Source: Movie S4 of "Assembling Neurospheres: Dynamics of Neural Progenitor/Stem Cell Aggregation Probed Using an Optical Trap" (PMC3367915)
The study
The authors use optical tweezers to hold single neural progenitor/stem cells from adult Sprague-Dawley rat hippocampus, bring them close to other cells or to neurospheres (floating clusters of such cells), and test whether, how fast and by what kind of contact they attach.

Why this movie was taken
It is one of the single cell-to-neurosphere trials, with a cell in which no filopodia are described. No drug treatment is stated. Cells are suspended in PBS on an agarose-coated coverslip. Imaging is transmitted light through a 100X oil objective, in greyscale, with no fluorescent marker. The single round cell starts at the white cross, which marks the focus of the 1064 nm trap; the large textured mass at the right is the neurosphere. The cross has the same image position in the first and last frames, so the sample may be moved relative to a fixed trap (not stated for this movie). One panel; printed clock 0.00 to 17.12 s, about 0.08 s per frame. Scale bar 10 µm.

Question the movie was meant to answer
What happens between the cell and the neurosphere when they are brought together and the trap is then moved relative to the neurosphere?

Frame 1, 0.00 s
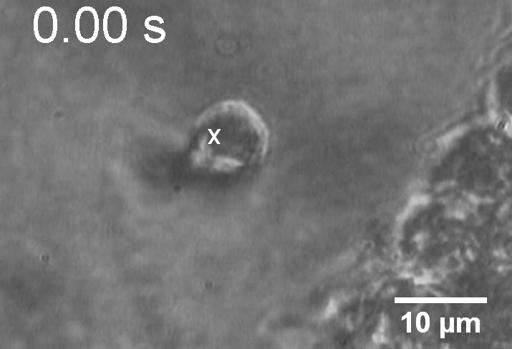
The system is a single neural progenitor/stem cell from adult rat hippocampus and a neurosphere, a floating cluster of the same kind of cell held together by cell-cell adhesion. In other work, N-cadherin junctions hold neural stem cells and their radial glial precursors to their neighbours (PMC6581678), so cadherins probably contribute to this cohesion. They bind across touching membranes in a calcium-dependent way and become stronger as they cluster and link to cortical actin. Integrins, other adhesion molecules and the sugar-rich cell coat can also help or hinder attachment. None of these is labelled here, and plain PBS may contain little calcium, so the molecules at work cannot be identified.

The trap will test how readily the surfaces stick: after a brief contact, pulling sets any new bonds against the optical force, which is typically up to some hundreds of piconewtons at most.

For now the two are separate. The suspended cell is round and about 8 µm across, as expected when cortical tension shapes a cell with no substrate to spread on, and it shows no resolvable filopodia. Held freely, it rests with its centre about 1.7 µm to the neurosphere side of the marked focus, so that offset, not the cross itself, is its position of zero pull. The refractile material near its lower edge is probably organelles or folded membrane. Roughly 15 µm of fluid separates it from the neurosphere, whose bulging border cells form a lobed surface with a thin projection at one point. No bridge is visible across the gap, so adhesion has not begun.

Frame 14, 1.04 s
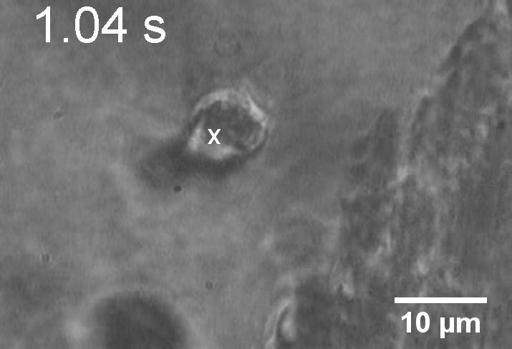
The trapped progenitor is still unattached, and what changes is its position relative to the neurosphere. For about the first 0.8 s neither moves noticeably. The neurosphere then sweeps past by about 11 µm in roughly a quarter of a second, largely along its own border, at up to about 60 µm/s, and presents a different stretch of that border. This is far too fast for cell crawling, and an out-of-focus round body, perhaps another cell, enters the view at the same time, so the sample is probably being moved around a fixed trap.

The cell does not travel with its surroundings. It shifts by only about 1.3 to 1.5 µm in the direction of the sweep, as expected if fluid drag, which I estimate at 4 to 5 pN at this speed, pushes it slightly off its resting place in the trap. Its altered rim and internal refractile pattern probably reflect slight rotation or a focus change, since active reshaping of the cortex would usually be slower. Roughly 10 µm of fluid still separates the surfaces, with no visible tether, so adhesion remains untested.

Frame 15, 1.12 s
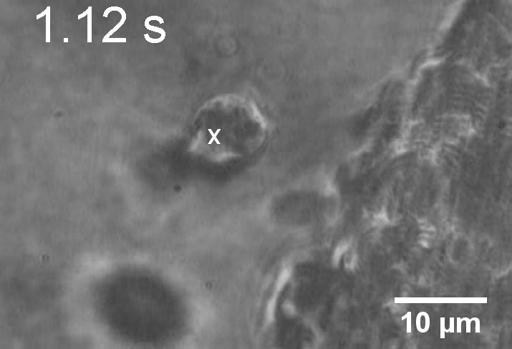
The sample is still being carried past the trapped progenitor, and no adhesion has formed. In 0.08 s the neurosphere border and the separate out-of-focus round body shift together by about 3 µm in the same direction, roughly 40 µm/s. That shared displacement strengthens the view that the sample moves around a fixed trap. The progenitor stays within about half a micrometre of its place, so the trap is resisting a fluid drag that I estimate at about 3 pN for a cell this size. A bond-loading pull would have to exceed that to be noticeable.

The neurosphere's border cells look sharper, probably because the sweep is slowing. A blurred lobe on its edge, perhaps a border cell at another depth, now lies about 5 µm from the progenitor, while the main border remains some 9 µm away. No tether is visible across the fluid, and the progenitor remains round, so its surface adhesion molecules are still untested.

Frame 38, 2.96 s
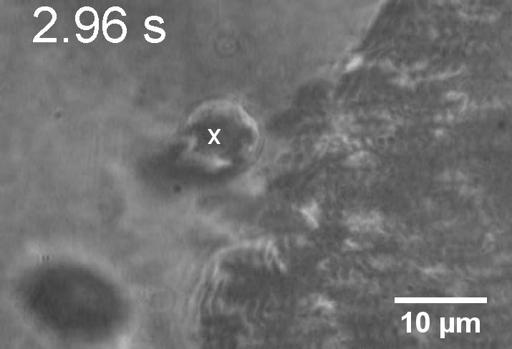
The neurosphere has now been brought almost against the progenitor, ending the long separation, but adhesion is not yet shown. The earlier sweep had essentially stopped by 1.44 s, and cell and neurosphere then held their spacing for about a second, with no tether spanning the fluid. From about 2.3 s a second approach began. The neurosphere and the separate round body advanced together by about 7 µm, mostly after 2.64 s at roughly 18 µm/s, so the sample was again being moved.

The nearest border cells now lie within about 1 to 2 µm of the progenitor, and the blurred lobe has passed below it, apparently at another depth. Motion blur and overlapping edge fringes prevent distinguishing a thin fluid film from membrane contact. The progenitor yields by about 1 µm along the approach, which drag, squeezed fluid or a light push could explain. It remains round with no spreading contact zone, and any adhesion molecules now meeting would need a pull to reveal bonds.

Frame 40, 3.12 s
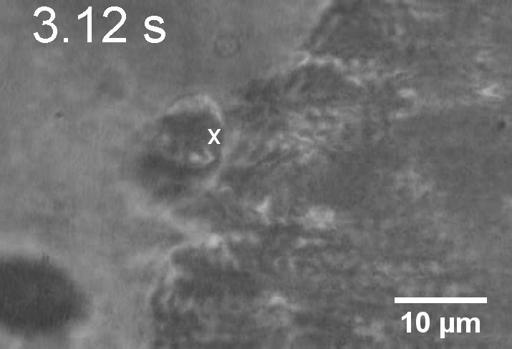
The neurosphere now drives the progenitor out of its resting place in the trap, the first strong evidence that their surfaces are touching. In the first 0.08 s the neurosphere advances about 2 µm and the cell yields about 1 µm; in the next, both move about 3 µm together. The cell ends roughly 4 µm off, with the trap focus near its neurosphere-facing rim.

Its earlier shift in a faster sweep was at most about 1.5 µm, so drag alone is unlikely; the border cells are probably pushing it, directly or through a very thin fluid film. This is compression, so it does not show adhesion, though it could bring surface adhesion molecules within binding range. The facing side looks slightly flattened, but the cell has blurred, probably by tilting or changing depth.

The dark patch just below the cell is not the blurred border lobe: it was already there before the neurosphere arrived, so it is probably optical shading. Near the trap's edge, the restoring force probably falls, so the cell's hold is uncertain.

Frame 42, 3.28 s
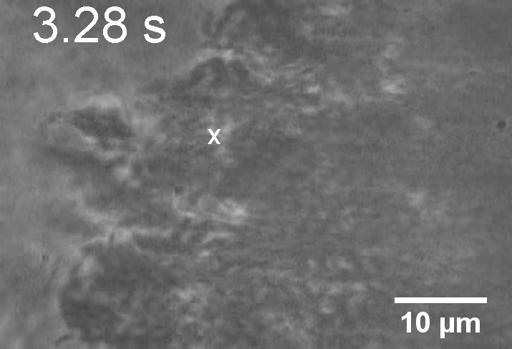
The progenitor has now been pushed out of the optical trap and is carried along at the neurosphere's border. By 3.20 s the focus already lies outside the cell's rim, and by 3.28 s the cell's centre is about 13 µm away, beyond the roughly one-cell-radius reach expected of a trap on a cell this size. The focus now falls within the neurosphere's image.

Cell and border cells move together by about 10 µm in 0.16 s, roughly 60 µm/s, keeping nearly the same spacing. This fits contact but does not prove adhesion: the neurosphere is still pushing from behind, and a freed cell would drift with the moving sample and fluid anyway. Any cadherin-like bonds would have had only a few tenths of a second to form.

The progenitor's round outline is now blurred and narrower, more likely from tilting or changing depth than from spreading. The dark shading and blurred lobe beneath it overlap and travel with it, so they cannot yet be assigned to the cell or to the border. A pull away from the neurosphere is still needed to test attachment.

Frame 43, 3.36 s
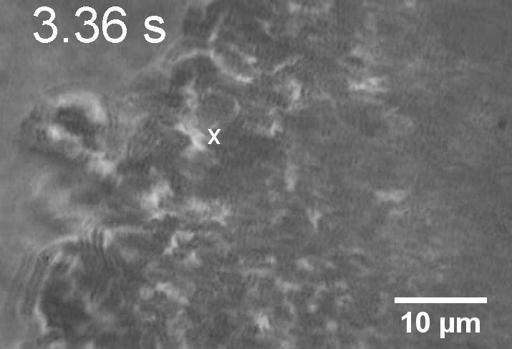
The progenitor is still being carried at the neurosphere's border, and the transport is slowing without separating them. Over 0.08 s the cell, the neighbouring border cells and texture deep inside the neurosphere all shift by roughly 3 µm in the same direction, about 35 µm/s compared with roughly 60 µm/s just before. The cell's centre now lies about 15 µm from the trap focus, so the trap is unlikely to be exerting a useful pull on it.

As the motion slows, the cell's rounded rim and refractile interior become clearer, which supports blur or tilt rather than spreading as the cause of its narrowed look. Refractile material joins the cell's image to the border without a clear fluid gap, but overlap in depth could produce this too.

Shared motion is what attachment predicts, yet flow and pushing predict it as well. Any new bonds, perhaps cadherin-like, have not been loaded; reversing the motion would test them.

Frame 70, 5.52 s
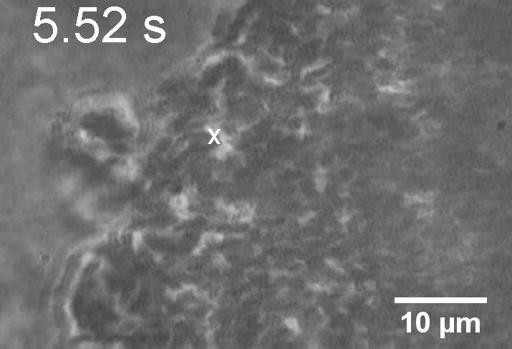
The progenitor stays with the neurosphere through about two seconds of near rest and then through a reversal of motion, so contact probably persists, though adhesion is still unproven. Until about 5.1 s, cell and border cells shift by only about half a micrometre, together. Then both retreat by roughly 2.5 µm in 0.4 s, back toward the cell's original side of the trap, with their spacing unchanged within blur.

On this retreat the neurosphere no longer pushes the cell from behind, so pushing alone cannot explain the shared motion. I said earlier that a reversal would test the bonds, but that holds only if something restrains the cell: its centre is still about 12 µm from the focus, and co-moving fluid could carry it. Diffusion would separate a cell this size by only about half a micrometre in 2 s.

The longer contact gives adhesion molecules, perhaps cadherins, more time to engage. The cell shows no clear spreading. Bringing it back within the trap's reach would permit a real pull.

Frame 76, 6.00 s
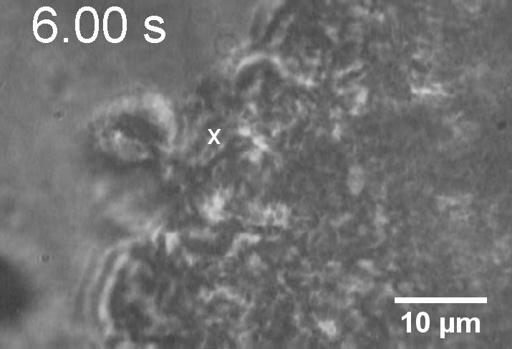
The progenitor stays with the neurosphere through a longer, steady retreat, so contact probably persists, but its bonds still go unloaded. Over 0.48 s the cell's refractile interior, the border cells and texture deep in the neurosphere all travel about 4 µm in the same direction, near 8 µm/s, with no measurable change in spacing. A dark, out-of-focus body re-enters on the open-fluid side and moves with them, so flow of the whole sample could still explain the cell's transport.

The cell's centre is now about 9 µm from the focus, probably still out of reach. The focus lies on the neurosphere side of the cell, so on re-entry the trap would first draw it toward the neurosphere. Bonds would be pulled only once the cell is carried past the place where it rested freely at the start, with its centre about 1.7 µm to the neurosphere side of the focus.

The cell looks clearer and slightly elongated, and a refractile patch on its neurosphere-facing side has shrunk. The neurosphere sharpens too, so a depth change or tilt is likelier than active spreading.

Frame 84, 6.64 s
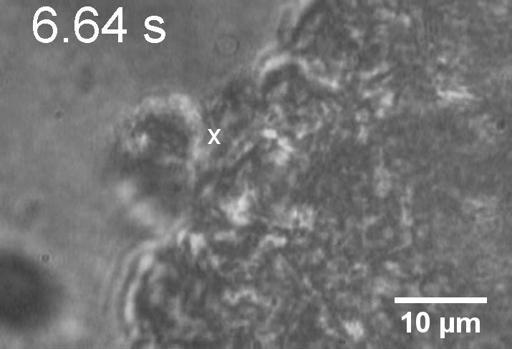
The progenitor is still riding with the neurosphere and is now coming within reach of the trap, but nothing has yet pulled on any bonds. The border cells retreat by about 2.6 µm, slowing from roughly 6 to 3 µm/s, and the cell moves with them to within about half a micrometre. This keeps contact plausible, though shared flow still explains it.

The cell's neurosphere-facing rim is now only about 1.5 µm from the focus and its centre about 6 µm away, so a weak trapping force may be starting to act. That force would draw the cell toward the neurosphere, pressing the surfaces together rather than testing them.

The cell changes appearance more than position: its crisp oval fades and its lower boundary merges with the blurred lobe beneath. That lobe keeps pace with cell and border alike, so it could belong to either. The cell has probably tilted or changed depth, perhaps with help from the trap; spreading would need a contact zone that visibly widens, and none is resolved.

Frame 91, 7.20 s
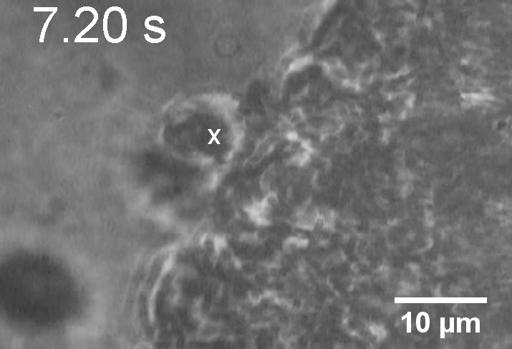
The trap has probably recaptured the progenitor and is pressing it toward the neurosphere, so any bonds are still not under outward tension. Until now the two moved together, but here the cell travels about 4 µm while the border cells move only about 2.4 µm. Its lead of about 1.6 µm builds up between 6.72 and 7.04 s and then stops growing. Shared flow cannot explain it, but optical attraction can: the focus now lies inside the cell, about 1.5 µm from its centre. By my estimate, less than 1 pN would overcome drag at this relative speed.

This shift weakens my case for persistent firm contact. The cell may have crossed a thin fluid gap, or slid or rolled along a loose contact. It stops about 3 µm short of the place where it rested when free, although the trap should still draw it onward, so the border is probably now blocking it.

As the cell's rim sharpens, probably as the trap draws it into the focal plane, the blurred lobe and a small refractile spot beneath the cell stay behind with the neurosphere. The spot therefore belongs to the border, and the lobe is probably another out-of-focus cell, not part of this one.

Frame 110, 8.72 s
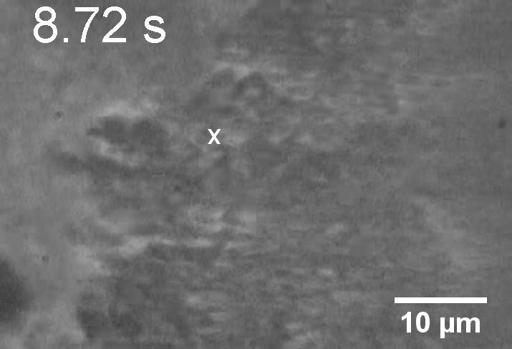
The neurosphere has driven the progenitor out of the trap a second time, which again points to contact but not yet to adhesion. Until 8.24 s the system was nearly at rest, border cells and progenitor shifting together by about 1.4 µm. All that while the trapped cell stayed 2 to 3 µm short of the place where it had rested freely, and did not advance on the border. The trap was therefore probably holding it pressed against the border cells for about a second. By 8.48 s both had drifted back about 1.5 µm. In the next 0.24 s they moved some 6 to 7 µm toward the open-fluid side, near 28 µm/s, with the separate round body. The cell's centre is now about 9 µm from the focus, probably out of reach.

Drag alone is an unlikely cause, because the trap held this cell during the faster first sweep. The border cells are probably pushing it, and as the trap resisted, the surfaces would have been pressed together. The extra contact time favours bond formation, but no bond has been pulled. The cell's streaked, flattened look is motion blur, not spreading.

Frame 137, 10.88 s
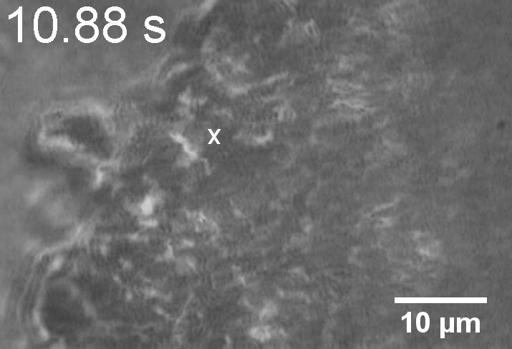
The progenitor keeps its place at the neurosphere's border while the sample is moved back and forth, which makes lasting contact more likely but still does not prove adhesion. The two travel on until the cell's centre is about 19 µm from the focus by 9.12 s and roughly 21 µm by 10.16 s, with a short reversal between. Then both return, covering about 6 µm in the last 0.32 s (near 18 µm/s), leaving the cell about 15 µm from the focus.

Between 9.28 and 10.88 s, across this outward trip and return, the cell and a bright patch in the border end up shifted by the same 1.8 µm, to within about 0.2 µm, and the cell's rim keeps its orientation. I estimate that a free cell would diffuse nearly half a micrometre in this time, so motion is perhaps restrained by early bonds, although nearby surfaces also slow diffusion and shared flow preserves spacing. The refractile spot at the cell's base keeps pace too, but it belongs to the border and says nothing about the cell.

The cell shows no measurable spreading, so any new bonds have not visibly enlarged the contact. With the trap out of reach, they remain unpulled.

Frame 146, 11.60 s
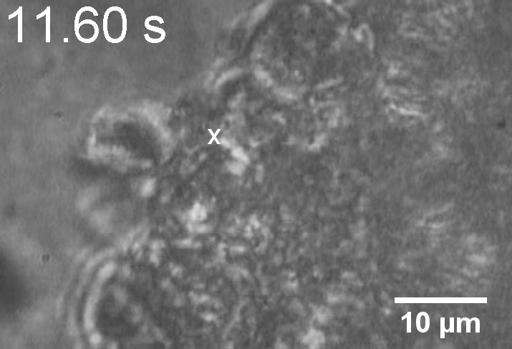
The progenitor returns with the neurosphere in two steps and stays in place at its border, but the trap still has not loaded any bonds. After a slow drift and a near pause, both cover about 3 µm between 11.36 and 11.52 s (roughly 17 µm/s), then slow again. Over the interval, the cell's outer rim and the bright border patch each move about 5.4 µm, matching within a few tenths of a micrometre. This favours continued contact, but the separate out-of-focus body is coming back into view as well, so shared flow can still carry the cell.

The cell's centre is still about 9 µm from the focus, probably beyond reach. Its outline becomes deeper and clearer as border texture sharpens, so tilt or refocusing is likelier than spreading.

The refractile spot below the cell now looks detached from the cell's rim, as expected of a neurosphere structure that only overlaps the cell in the image.

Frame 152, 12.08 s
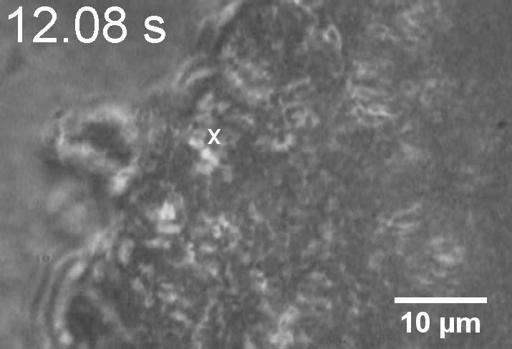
The neurosphere and the progenitor have reversed direction and are moving away from the trap again, so the last approach ended before any bond was loaded. Cell and border cells travel about 3.4 µm toward the open fluid in two quick steps, each near 12 µm/s, around 11.7 and 12.0 s. Bright patches in the border and the cell's outer rim keep their spacing within a few tenths of a micrometre. The neurosphere could now be pushing the cell from behind, and the separate out-of-focus body leaves the view, so shared flow also remains possible. The cell's centre is about 13 µm from the focus, out of reach.

The border's refractile spot now meets the cell's lower rim as a continuous streak, having lagged the cell by roughly half a micrometre. Membrane could have been drawn into contact there, but a slight tilt or focus change bringing overlapping structures into line is at least as likely, so I cannot call it an adhesive link.

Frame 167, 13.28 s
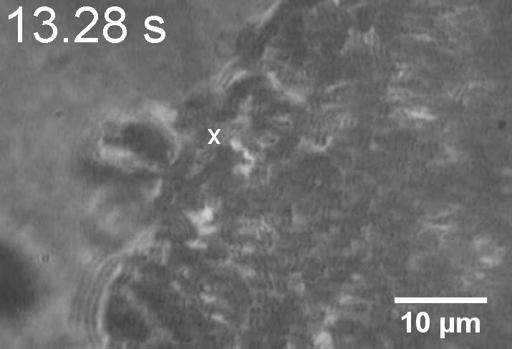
The progenitor follows the neurosphere through another full reversal and is nearing the trap again, so contact remains likely, but no bond has yet been pulled. Both travel about 4.5 to 5 µm farther into the open fluid by 12.48 s, pause with the cell's centre nearly 18 µm from the focus, then return by about 9 µm, mostly at roughly 17 µm/s after 12.88 s. The separate dark body re-enters, so shared flow still explains much of this. The cell's centre is now about 8 µm from the focus, at the limit of likely reach.

The cell's rim gains about half a micrometre on the border patches during the return. That could be slight settling or rolling against the border, but a focus change is likelier, because the cell as a whole does not gain and the neurosphere's texture also fades.

The streak at the cell's lower rim has opened again while its refractile spot keeps pace with the border patches, so it was not an adhesive link.

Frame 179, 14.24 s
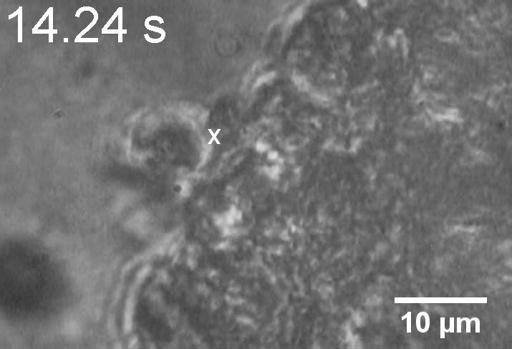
The progenitor rides back with the neurosphere to the edge of the trap's reach, still without any bond being pulled. Both move about 3 µm, covering over a third of it in the first 0.16 s and then creeping at roughly 2 µm/s, with the separate dark body following. The cell's rim keeps its spacing from bright border patches within about 0.3 µm, so the small gain I noted at 13.28 s does not continue.

The cell's near rim is now under 1 µm from the focus and its centre about 5 µm away. At a similar distance the trap earlier drew the cell some 2 µm ahead of the border; no such jump has happened yet. Closer contact or early bonds could be blocking it, but a change in depth or trap reach could too.

The cell looks rounder as its rim sharpens, arguing against spreading. A dark dot at its lower rim stays fixed in the image, so it is probably dirt in the optics, not a bleb or link.

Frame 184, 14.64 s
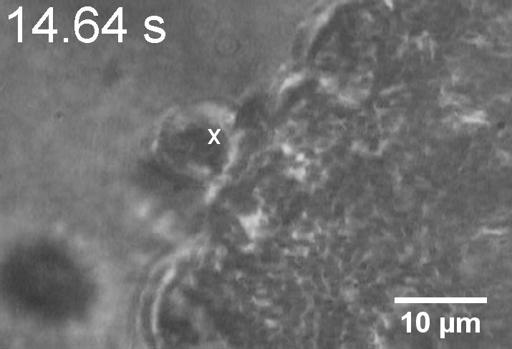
The progenitor is now back within the trap's reach but still moves in step with the neurosphere, so the trap is probably pressing the two together rather than pulling on bonds. Over 0.4 s, both the cell's rim and the bright border patches travel about 2.8 µm (near 7 µm/s), with spacing constant within about 0.4 µm. The separate dark body follows at nearly the same rate.

The focus now lies inside the cell, roughly 2 µm to the neurosphere side of its centre, so the cell is still nearly 4 µm short of its free resting place. On the earlier return, the cell jumped ahead of the border before reaching this position; here it does not. Probably the cell already rests against the border with no fluid gap left to cross, since its rim is about as far from the bright border patches as it was after that jump. Early bonds could also resist sliding, but a weaker trap hold at a different depth remains possible.

The streak along the cell's facing rim looks continuous again, though overlap in depth could create it. The real test comes if the neurosphere keeps retreating and carries the cell past its free resting place, about 1.7 µm beyond the focus.

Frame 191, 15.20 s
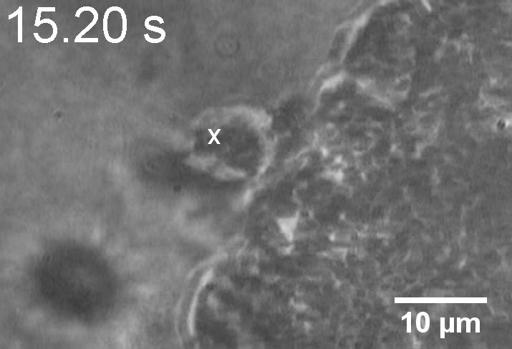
The progenitor has now been carried back to the place where the trap held it when it was free, so the trap has stopped pressing it toward the neurosphere but has not yet begun to pull it away. Its centre crosses the focus at about 15.0 s and lies nearly 2 µm beyond it by 15.20 s. That matches its offset at the start of the movie, so the optical force should now be close to zero. Any further retreat will load the contact.

The border patches retreat about 4 µm, reaching about 11 µm/s, and the cell follows to within about 0.4 µm, starting to fall behind near 14.9 s. The separate dark body lags by about 1 µm over the same interval, so material in the fluid does not keep up with the neurosphere exactly, while the cell nearly does. That favours a contact that restrains the cell, perhaps through cadherins or other surface molecules, but without an opposing pull it is weak evidence of adhesion.

The facing rim stays joined to the streak beside the border, with no tether or stretching of the cell.

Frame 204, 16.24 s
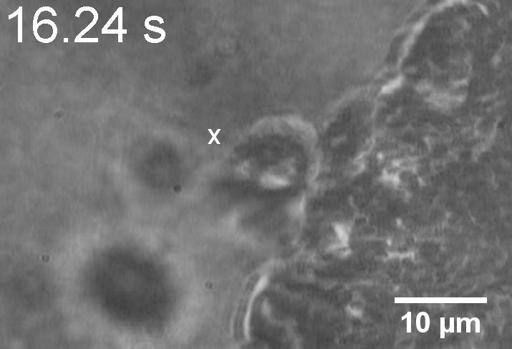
The neurosphere pulls the progenitor out through the trap, the first real load on the contact and the strongest evidence so far that the two have adhered. The cell starts at its free resting place, with its centre just under 2 µm beyond the focus, and ends nearly 7 µm beyond it on the neurosphere side, the focus leaving its rim near 15.6 s. By then it is already more than 2 µm past its resting place. In the first sweep, drag of some 4 to 5 pN displaced the held cell by only about 1.5 µm, whereas drag here, at about 8 µm/s, is only around 0.6 pN. Surface bonds, cadherin-based or otherwise, probably supplied the missing several piconewtons, unless the trap acts more weakly at this depth.

The border advances about 6 µm but the cell only about 5. Almost all this lag accumulates by about 15.7 s, while the trap can still pull; the spacing then nearly holds. The contact probably stretched, slid or rolled slightly without failing, though tilt could contribute. No tether is resolved.

The streak follows the border as the cell lags, so it belongs to the neurosphere and is not stretched cell membrane.

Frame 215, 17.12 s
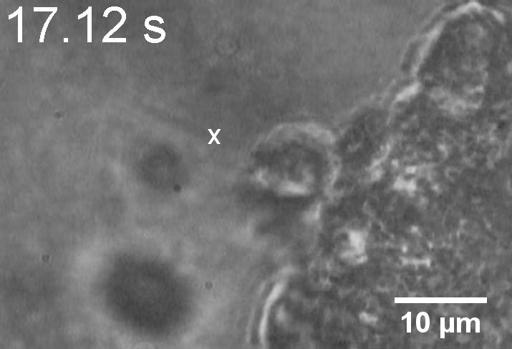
The progenitor ends the movie still riding at the neurosphere's border, a state consistent with adhesion that survived the pull, though this last interval does not test it further. Both move about 2.8 µm farther from the focus, stop near 16.8 to 16.96 s, then return by roughly 1 µm. Their spacing holds within about 0.3 µm through the reversal, but the separate dark body moves similarly and the cell's centre stays about 7 to 10 µm from the focus, so shared flow could suffice. Before the stop the cell regains about 0.2 µm on the border. That could be a stretched contact relaxing now that the trap no longer pulls, but the cell's upper rim does not follow, so a slight tilt fits as well.

The case for adhesion therefore rests on the cell's passage out through the trap between about 15.2 and 15.7 s. That puts any load-bearing attachment within about 12 s of first probable contact, during which the surfaces were pressed together repeatedly. No filopodium or tether is resolved, so cell-body contact was probably enough. The cell remains round, without visible spreading, as expected of early surface bonds, perhaps cadherins, before cortical remodelling.

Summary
Suspended neural progenitors and neurospheres can stick when surface molecules, cadherins in other work, bind across touching membranes. Here the trap held the round cell, its centre about 1.7 µm to the neurosphere side of the marked focus, while the sample was probably moved around it, bringing the neurosphere close by 2.96 s. The border cells probably touched the progenitor near 3.1 s and pushed it from the trap by 3.28 s. This was compression, not proof of adhesion. As the neurosphere retreated, the trap drew the cell about 1.6 µm ahead of the border around 6.7 to 7.04 s, so attachment was then absent, loose or able to slide or roll. The cell then stopped 2 to 3 µm short of its free resting place, probably pressed against the border, until 8.24 s. A second push displaced it by 8.72 s, and it stayed at the border through several reversals. At about 15.2 s the retreat carried it back to its resting place and then beyond, so the trap should have opposed its motion. It left the trap near 15.6 s and was still at the border at 17.12 s, round and without visible spreading.

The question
The movie answers this partly. The progenitor most likely attached through its cell body: it began trapped and separate (0.00 s), but ended beside the neurosphere with the focus empty (17.12 s). The decisive interval is 15.2 to 15.7 s, when the neurosphere pulled the cell more than 2 µm past its resting place and out of the trap, although an estimated 4 to 5 pN of drag had earlier shifted it by only about 1.5 µm. Load-bearing attachment therefore probably arose within about 12 s of first contact. The displacements at 3.28 and 8.72 s fit pushing, and shared motion at 13.28 s fits flow. The study's other trials support this reading: a cell treated with the calcium chelator EGTA was also pushed from its trap and rode part of the way back with its partner, but then stayed in the trap as a gap opened. An adhering cell in another neurosphere trial left the trap with the neurosphere, as here. A weaker trap at another depth, unmeasured bond force and overlapping images prevent a clear answer.

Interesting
1. The contact may strengthen with time or compression. The cell jumped ahead of the border near 7 s, yet at 15.2 to 15.7 s it resisted a pull. Its failure to jump again at 14.64 s adds little, because the cell already sat as close to the border as after the first jump. Confidence is low to moderate, because the first jump was toward the neurosphere and the later pull away from it, and depth and contact site may differ. Calibrated pulls after set contact times and pushing forces, with calcium chelation or N-cadherin blocking, would test it.

2. The contact may yield without failing. The cell lagged the border by about 1.3 µm between about 14.9 and 15.7 s, mostly after 15.20 s, then nearly held its spacing. Bond stretch, membrane tethering, sliding or rolling could explain this. Confidence is low, since tilt could mimic it. A membrane dye, surface beads and faster imaging in depth would distinguish them.

3. The contact may be partly elastic. Once the cell was out of the trap, it regained about 0.4 µm on the border between 15.76 and 16.8 s, as a stretched link would when its load is removed. Confidence is low, because the cell's upper rim did not recover, so tilt or refocusing may explain it. Repeated pull-and-release cycles with a bead on the cell surface would show whether the recovery follows the load.

